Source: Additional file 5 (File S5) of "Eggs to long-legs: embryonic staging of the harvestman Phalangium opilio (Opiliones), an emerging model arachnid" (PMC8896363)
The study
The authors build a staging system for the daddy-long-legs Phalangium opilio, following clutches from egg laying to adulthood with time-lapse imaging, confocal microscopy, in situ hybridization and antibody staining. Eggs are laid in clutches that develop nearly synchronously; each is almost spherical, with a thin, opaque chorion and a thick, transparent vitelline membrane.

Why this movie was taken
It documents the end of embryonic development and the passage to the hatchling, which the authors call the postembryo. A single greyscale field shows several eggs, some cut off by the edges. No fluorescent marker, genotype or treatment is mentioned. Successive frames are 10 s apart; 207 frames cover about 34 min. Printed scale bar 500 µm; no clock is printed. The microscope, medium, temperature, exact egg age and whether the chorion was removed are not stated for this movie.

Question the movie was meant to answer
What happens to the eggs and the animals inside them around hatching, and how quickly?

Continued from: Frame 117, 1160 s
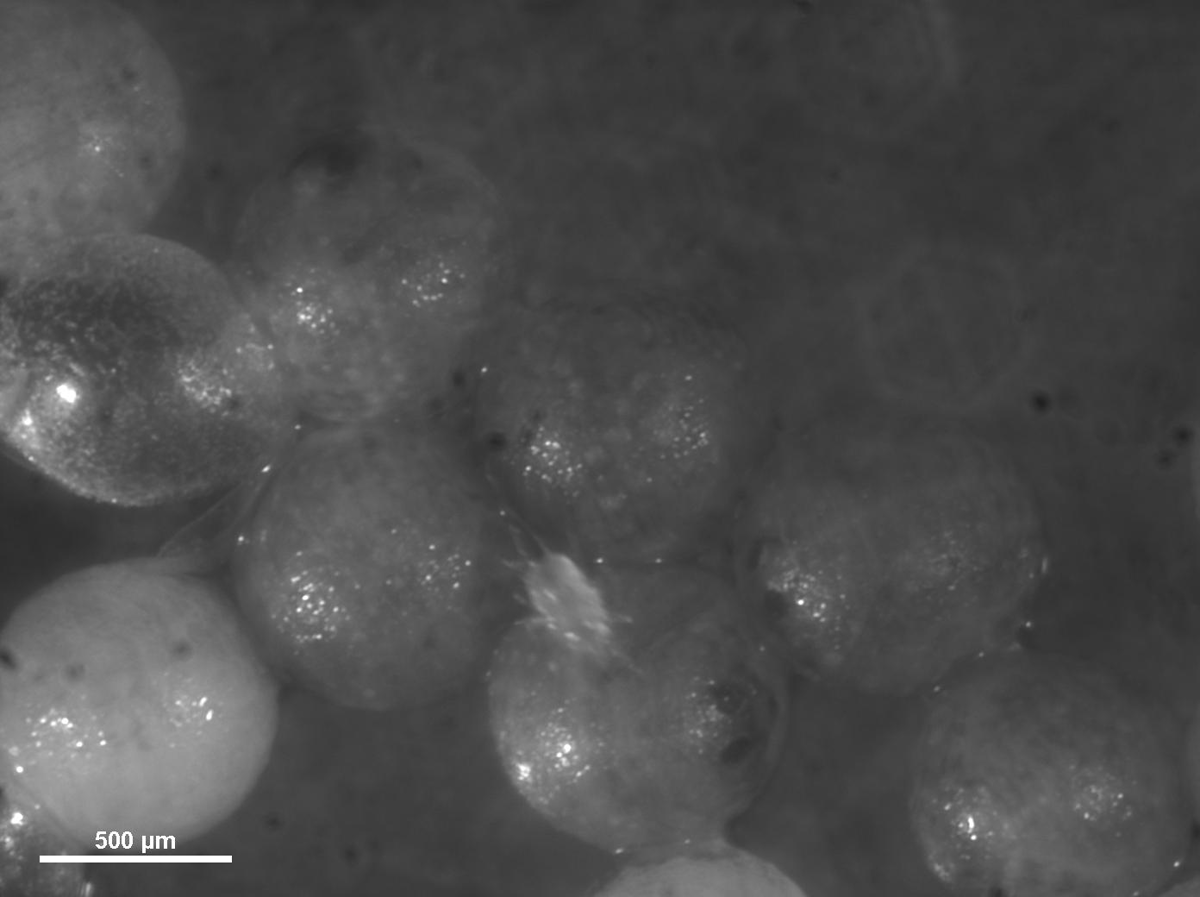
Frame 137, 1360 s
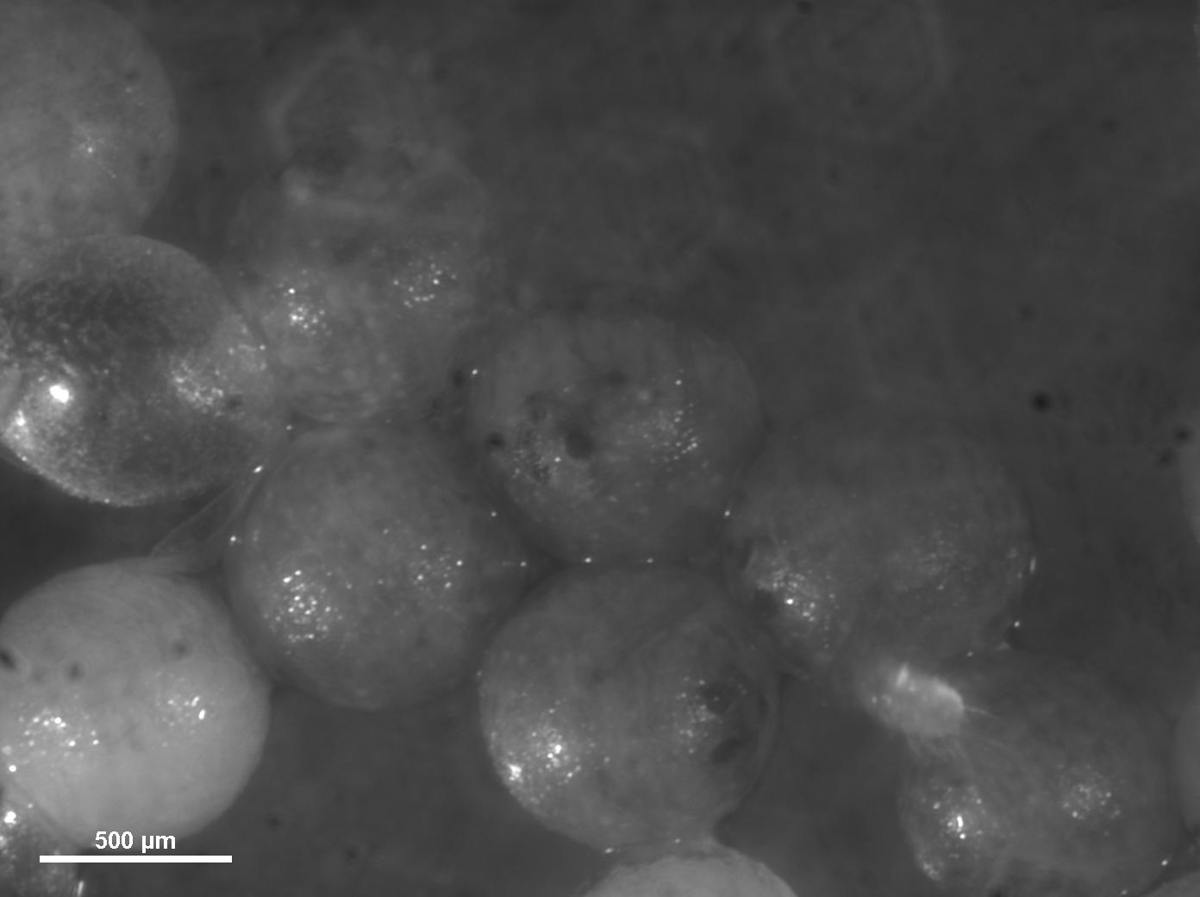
The upper middle embryo turns in bursts and brings pigmented eyes into view. A burst at 1200-1220 s fills out the egg's upper outline and brings a dark spot to its lower margin. After about 90 s of rest, a second burst at 1320-1330 s exposes several dark patches low on the face, one round with a bright centre like a lens, and carries them roughly 0.15 mm up toward the middle of the egg, where they persist. The patches move together while neighbouring eggs hold still, so the embryo has probably rotated inside its membrane by muscle contraction, though the whole egg could have rolled. The full outline argues against a leaking puncture.

The uppermost embryo shows no matching activity: its dark patch and surface stay put beneath a growing angular rim that resembles the out-of-focus highlights over empty background, so this is not an emerging body.

The mite-like animal keeps patrolling: it passes beside the upper middle egg at 1230 s, is out beyond the eggs at 1240 s, stands on the palest egg at 1330 s and, if the same individual, reaches the right-hand eggs by 1360 s, with no visible egg damage.

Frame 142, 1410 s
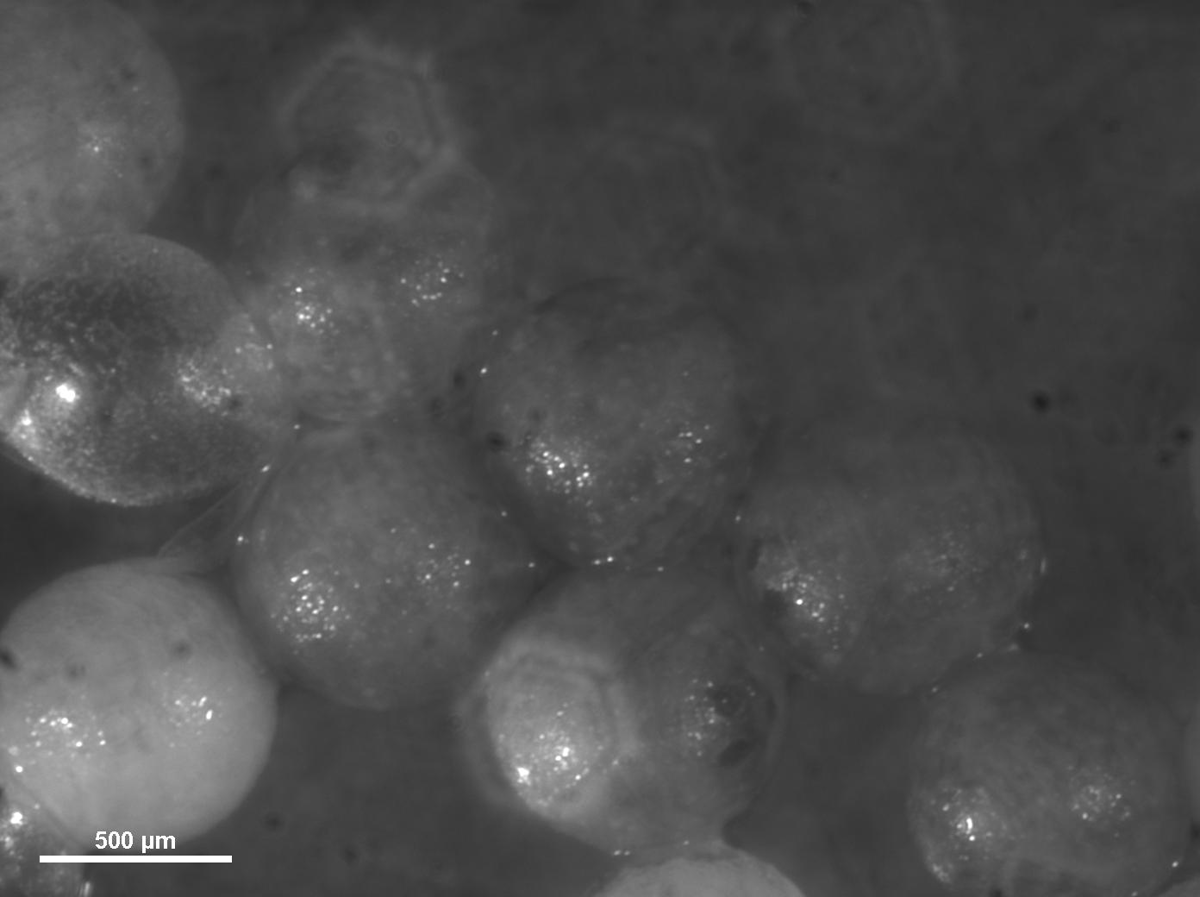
The upper middle embryo makes the clearest movement here, probably a fast turn. Its dark patches hold until 1390 s, shift toward the egg's upper margin by 1400 s and are gone by 1410 s, leaving a smoother face and a notched upper outline. Muscle contraction twisting the animal inside its membrane fits, with the presumed eyes carried out of view. Rolling of the whole egg is possible, although the neighbours show only a small shared shift. No tear or free leg is visible. The turn follows about a minute of stillness, continuing the pattern of short efforts and long rests.

The lower central embryo has not begun hatching: its presumed eyes stay put while a six-sided pale rim develops over it from 1370 s. Rims of the same shape and size, about 0.45 mm, lie over the uppermost egg and the empty background, so they are out-of-focus highlights.

The mite-like animal runs about 1.2 mm to the left central egg by 1370 s, then leaves view.

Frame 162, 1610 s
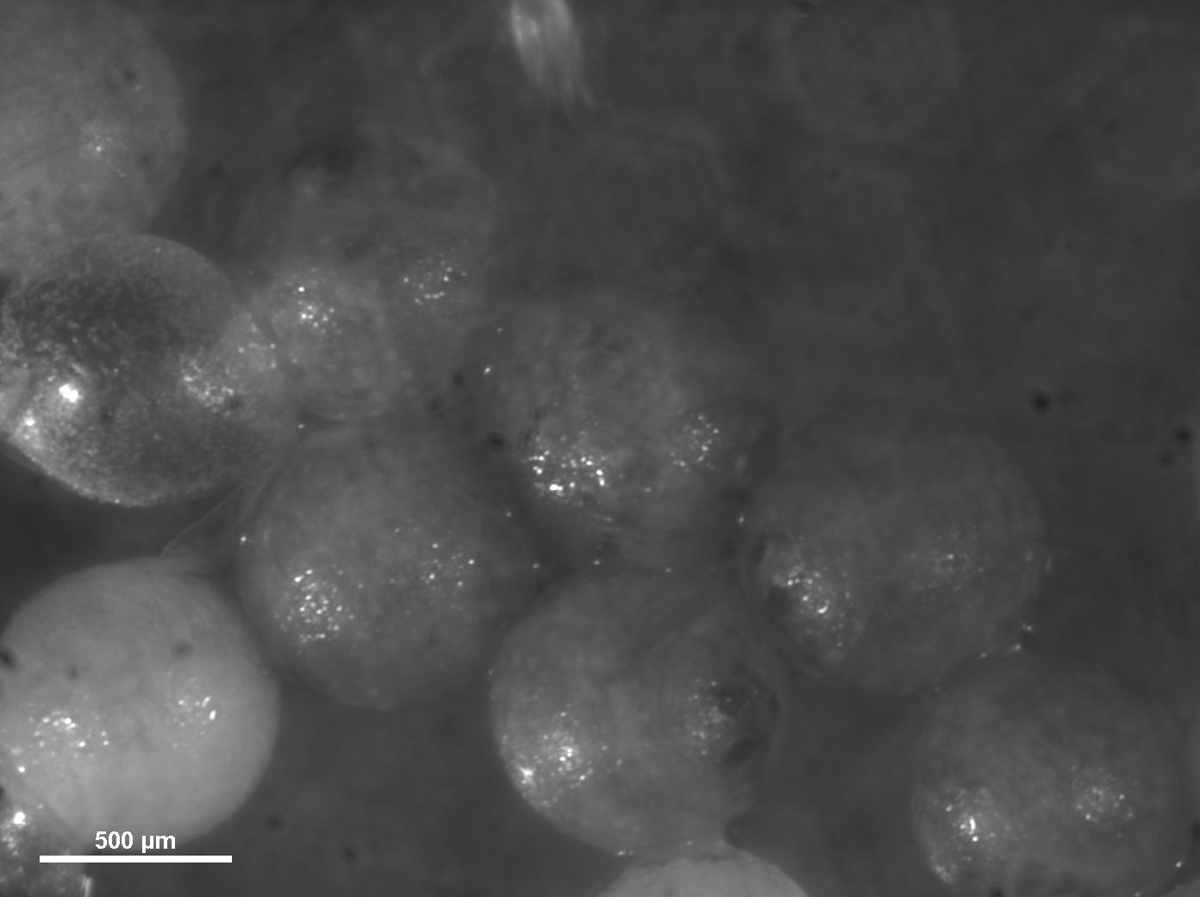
The upper middle embryo is still the only active one, probably squirming hard against its membrane in bursts of 30-40 s. Its notched outline holds to 1450 s. In a burst at 1460-1490 s the body bulges toward the right-hand egg and its smooth face turns mottled. Another at 1520-1550 s rounds it up again, and it then rests for about 50 s. At 1610 s it starts moving once more, with the mottled mass sitting higher, fine creases and a dimmer, looser margin below. Muscle contractions redistributing yolk and haemolymph would fit, perhaps beginning to strip or stretch the membrane before exit, but I see no tear, free leg or clear eye, so hatching is not shown.

The lower central embryo stays still, its presumed eyes fixed, while the out-of-focus highlight over it fades away by 1610 s.

A mite-like animal is on the dark granular egg at 1510-1520 s. The pale, streaked, tapering object, about 0.28 mm long, that enters beyond the eggs at 1610 s matches it in size and bristly look, so it is probably the mite again rather than part of a hatchling.

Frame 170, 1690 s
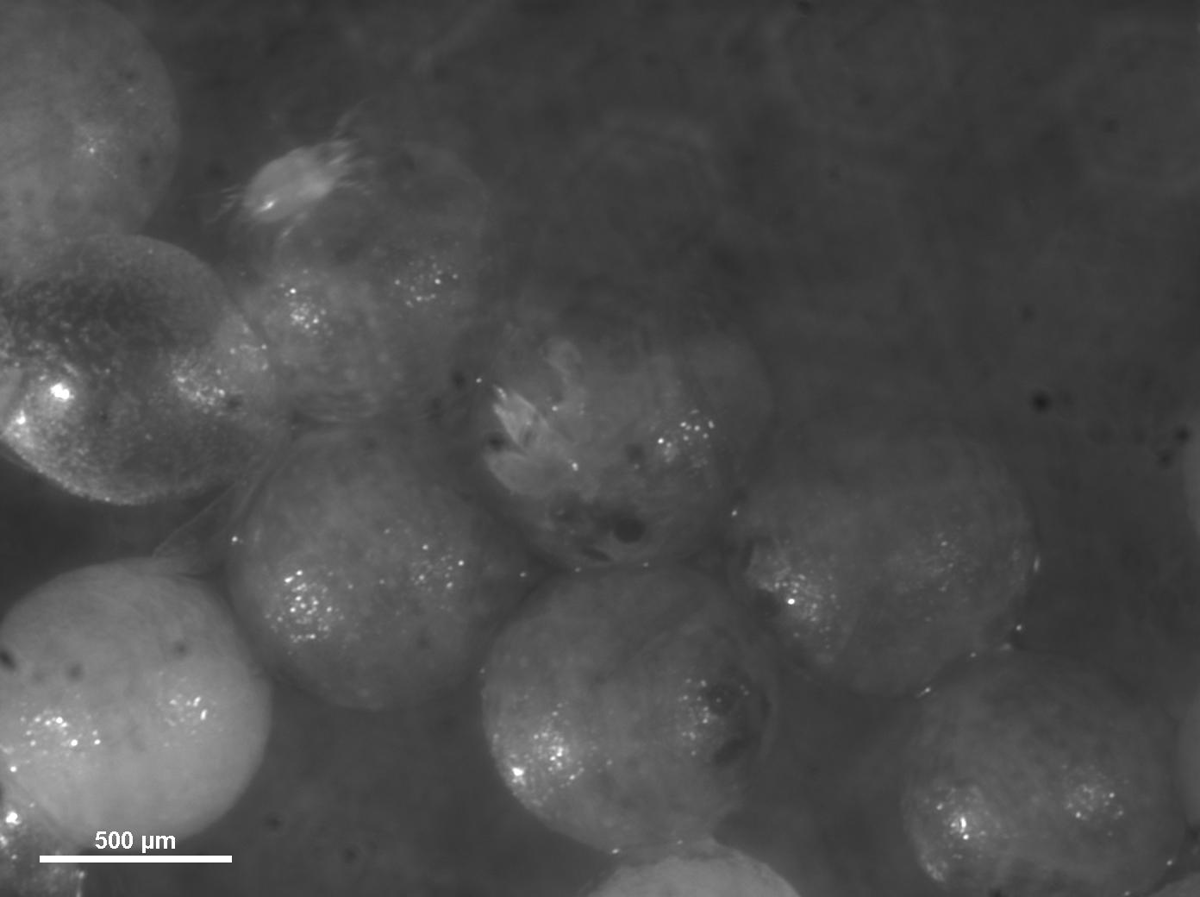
The upper middle embryo turns again and brings a bundle of probable appendage tips to the surface, the strongest sign so far of hatching under way. By 1620 s a pleated, fan-shaped bundle with pointed tips appears low on this egg, where the surface was smooth before. It sits on the lower left flank by 1640 s, with a dark spot at the lower margin. Both then barely move through 1680 s, a rest of about 50 s. At 1690 s the bundle jumps about 0.17 mm further up, separates into two groups of smooth lobes, and dark patches, one round, come into view at the lower margin. Bundle and presumed eyes moving together suggest that the animal rolls in bursts, probably by muscle contraction, carrying its folded limbs with it. The glints of taut membrane on this flank disappear where the bundle lies at 1690 s, so the covering may already be open there, though no tear edge is visible and no leg is free. The neighbours stay closed.

The mite is between the upper middle and right-hand eggs by 1620 s, and by 1690 s its bristly body, about 0.27 mm long, stands over the uppermost egg.

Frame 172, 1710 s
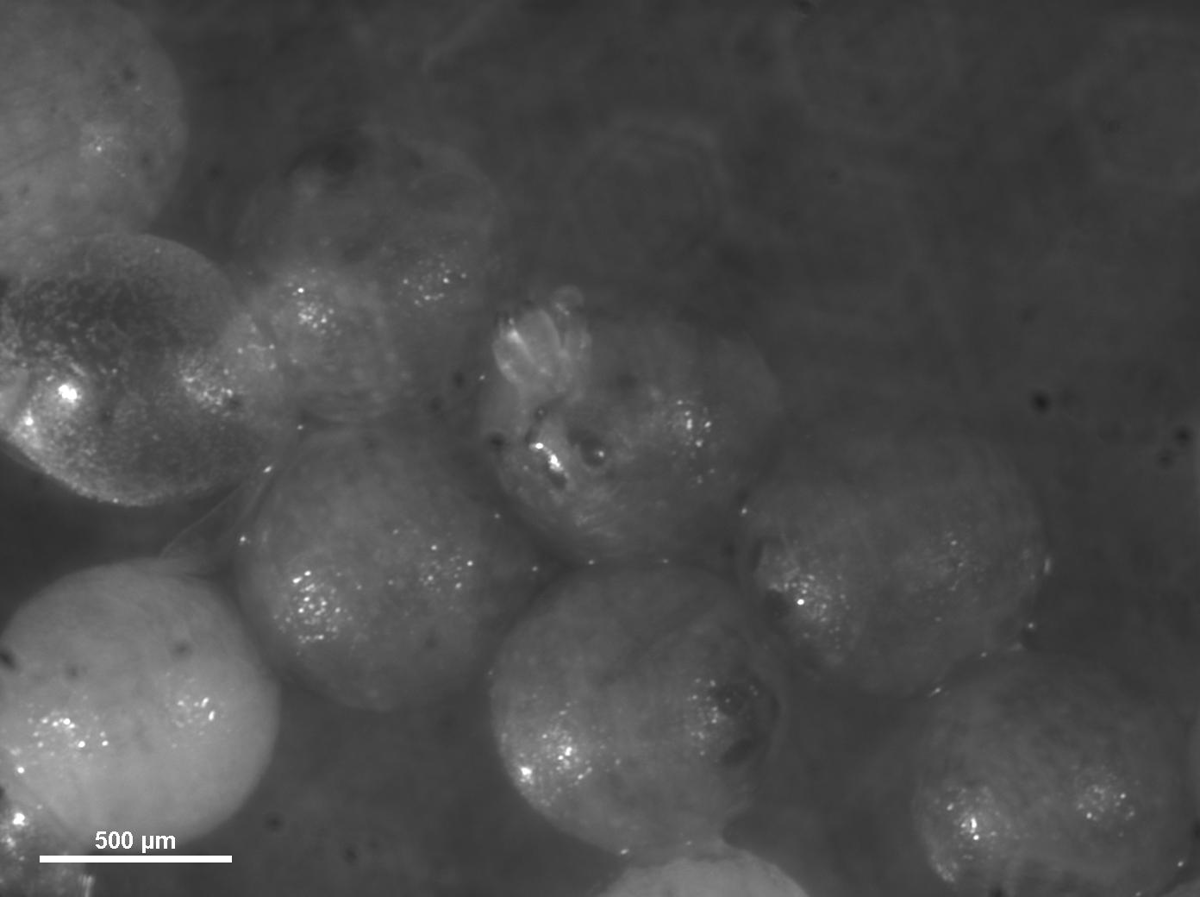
The upper middle embryo makes another strong turn, probably by muscle contraction, and exposes its head region. Its round dark eye travels about 0.23 mm up the egg face in 20 s, faster in the second 10 s, and the appendage bundle moves a similar distance the same way. The neighbours shift only about 30 µm together, so this animal is moving on its own. By 1710 s the eye carries a sharp glint, as a smooth lens would, and a wet-looking ridge with dark slits faces it, perhaps part of the eye-bearing mound.

The bundle now resolves into several smooth, rounded, finger-like lobes at the egg's upper left margin, as expected of limbs folded side by side. They may be pushing through an opening, but no tear edge is visible and no leg has straightened.

The mite runs about 2 mm off the uppermost egg by 1700 s, then leaves view. That egg's dark patch is unchanged.

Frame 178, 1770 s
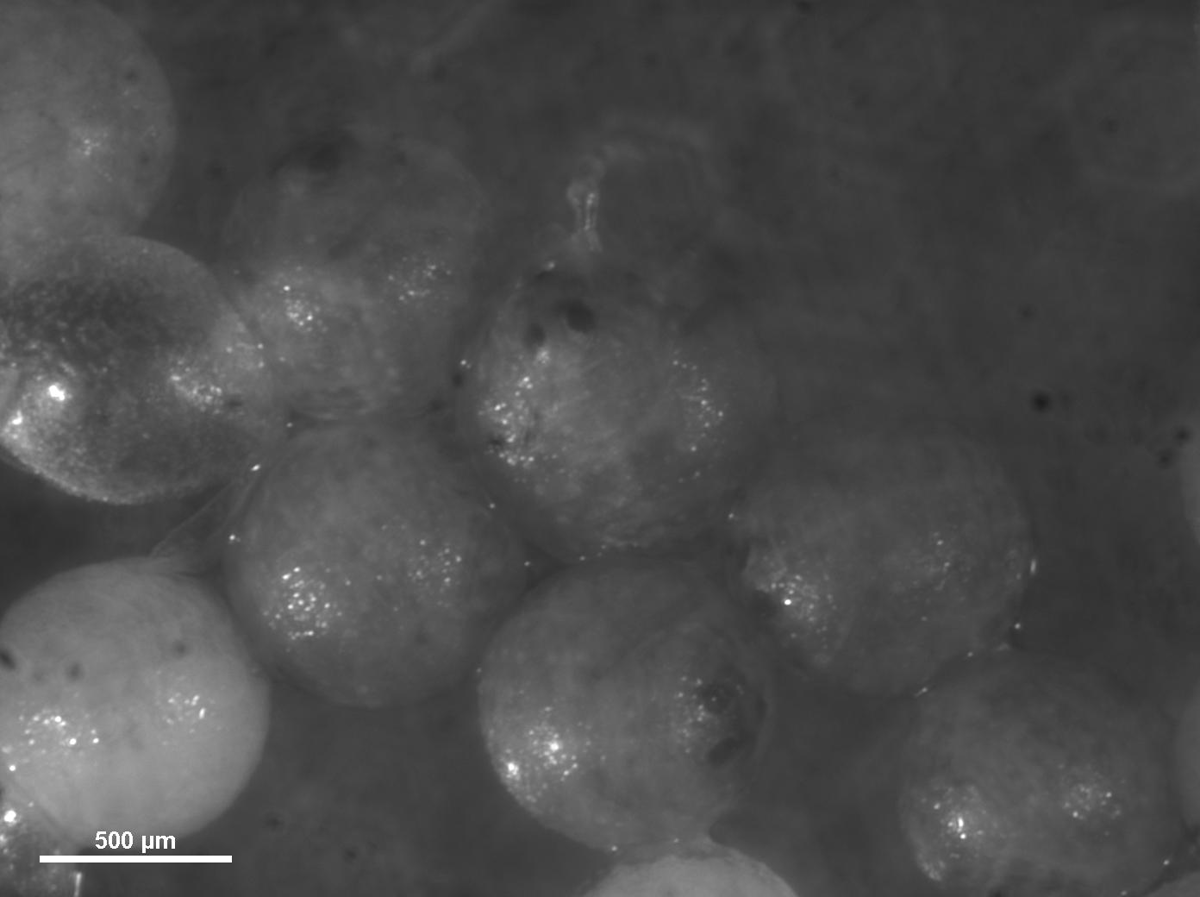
The upper middle animal is now very probably hatching: its appendages appear to be coming free and its head region follows toward the same side. It works in bursts, resting to 1720 s, sliding through 1740 s, pausing at 1750 s, then surging again. Its eye travels about 0.35 mm toward the appendage end, and by 1760-1770 s a second dark eye shows beside it, as expected of the paired eyes on a harvestman's eye mound.

The finger-like lobes protrude past the rounded body as a compact bundle through 1750 s. At 1760 s they spread apart and a slender, segmented-looking process reaches well beyond them. This strengthens the reading of folded appendages, with muscle contraction and haemolymph pressure probably unfolding them. By 1770 s the lobes are gone from the margin and only part of the thin process remains visible, so the others may have extended out of focus or tucked beneath the body. A trailing strand of shed membrane is possible, and no tear edge is visible.

The neighbours stay enclosed, so hatching is not synchronous to the minute.

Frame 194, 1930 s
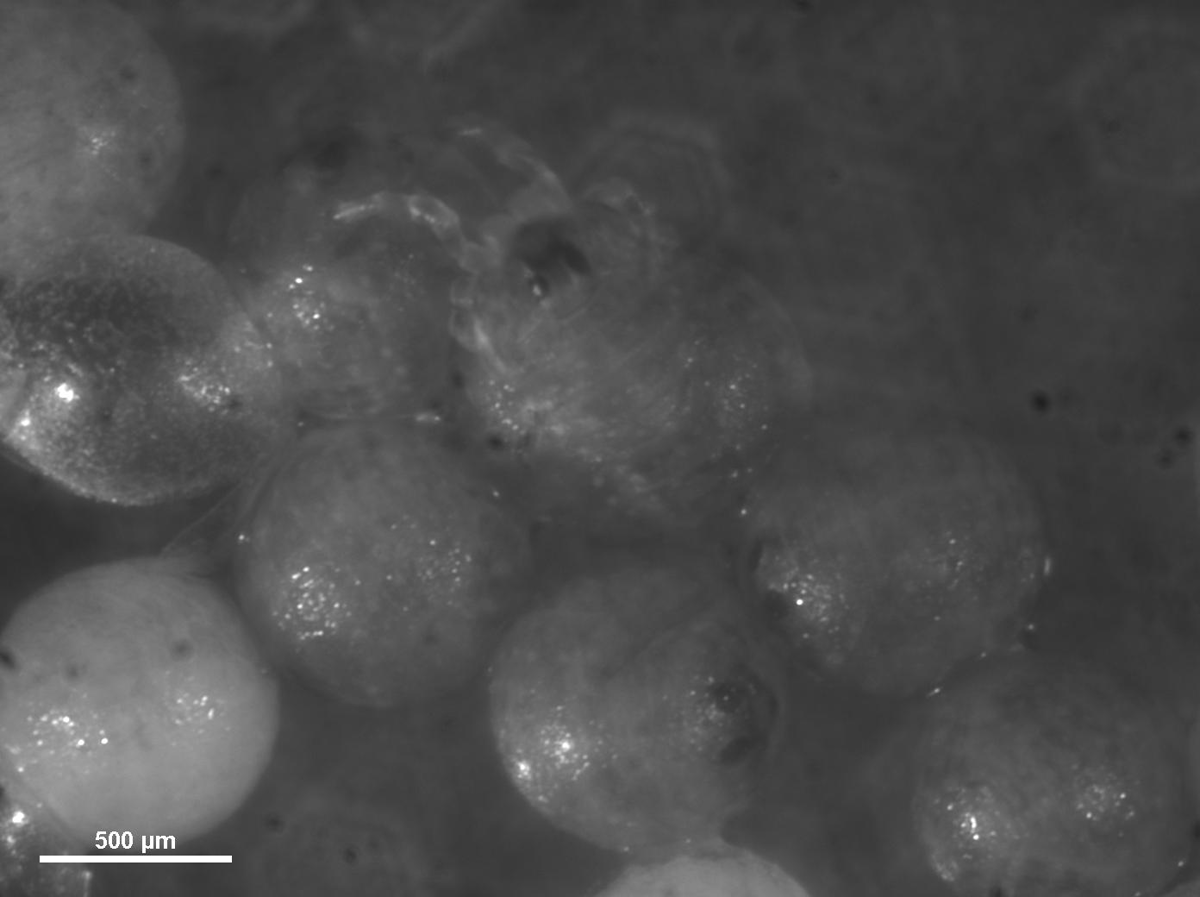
The upper middle animal is now clearly hatching, freeing its front appendages in repeated strokes rather than one push, and it no longer rests between efforts. A segmented process swings toward the uppermost egg at 1800 s, is largely out of sight by 1820 s as the head rocks back, then reappears with blunt lobes at 1830 s. These fold over at 1880 s, and by 1930 s two curved, jointed appendages, each with about 0.3 mm visible, reach outward while others lie along the flank. This swinging and bending makes a passive membrane strand unlikely. Muscles probably flex the joints while haemolymph pressure extends them.

The eye-bearing region ends roughly 0.2 mm nearer the exit side, and the rear withdraws from the lower central egg, opening a gap. Fine creases gather at that trailing end from about 1850 s, probably vitelline membrane or embryonic cuticle slipping backward and wrinkling, though no tear edge is visible. The long legs are not yet straightened, so emergence is incomplete, and the neighbours remain enclosed.

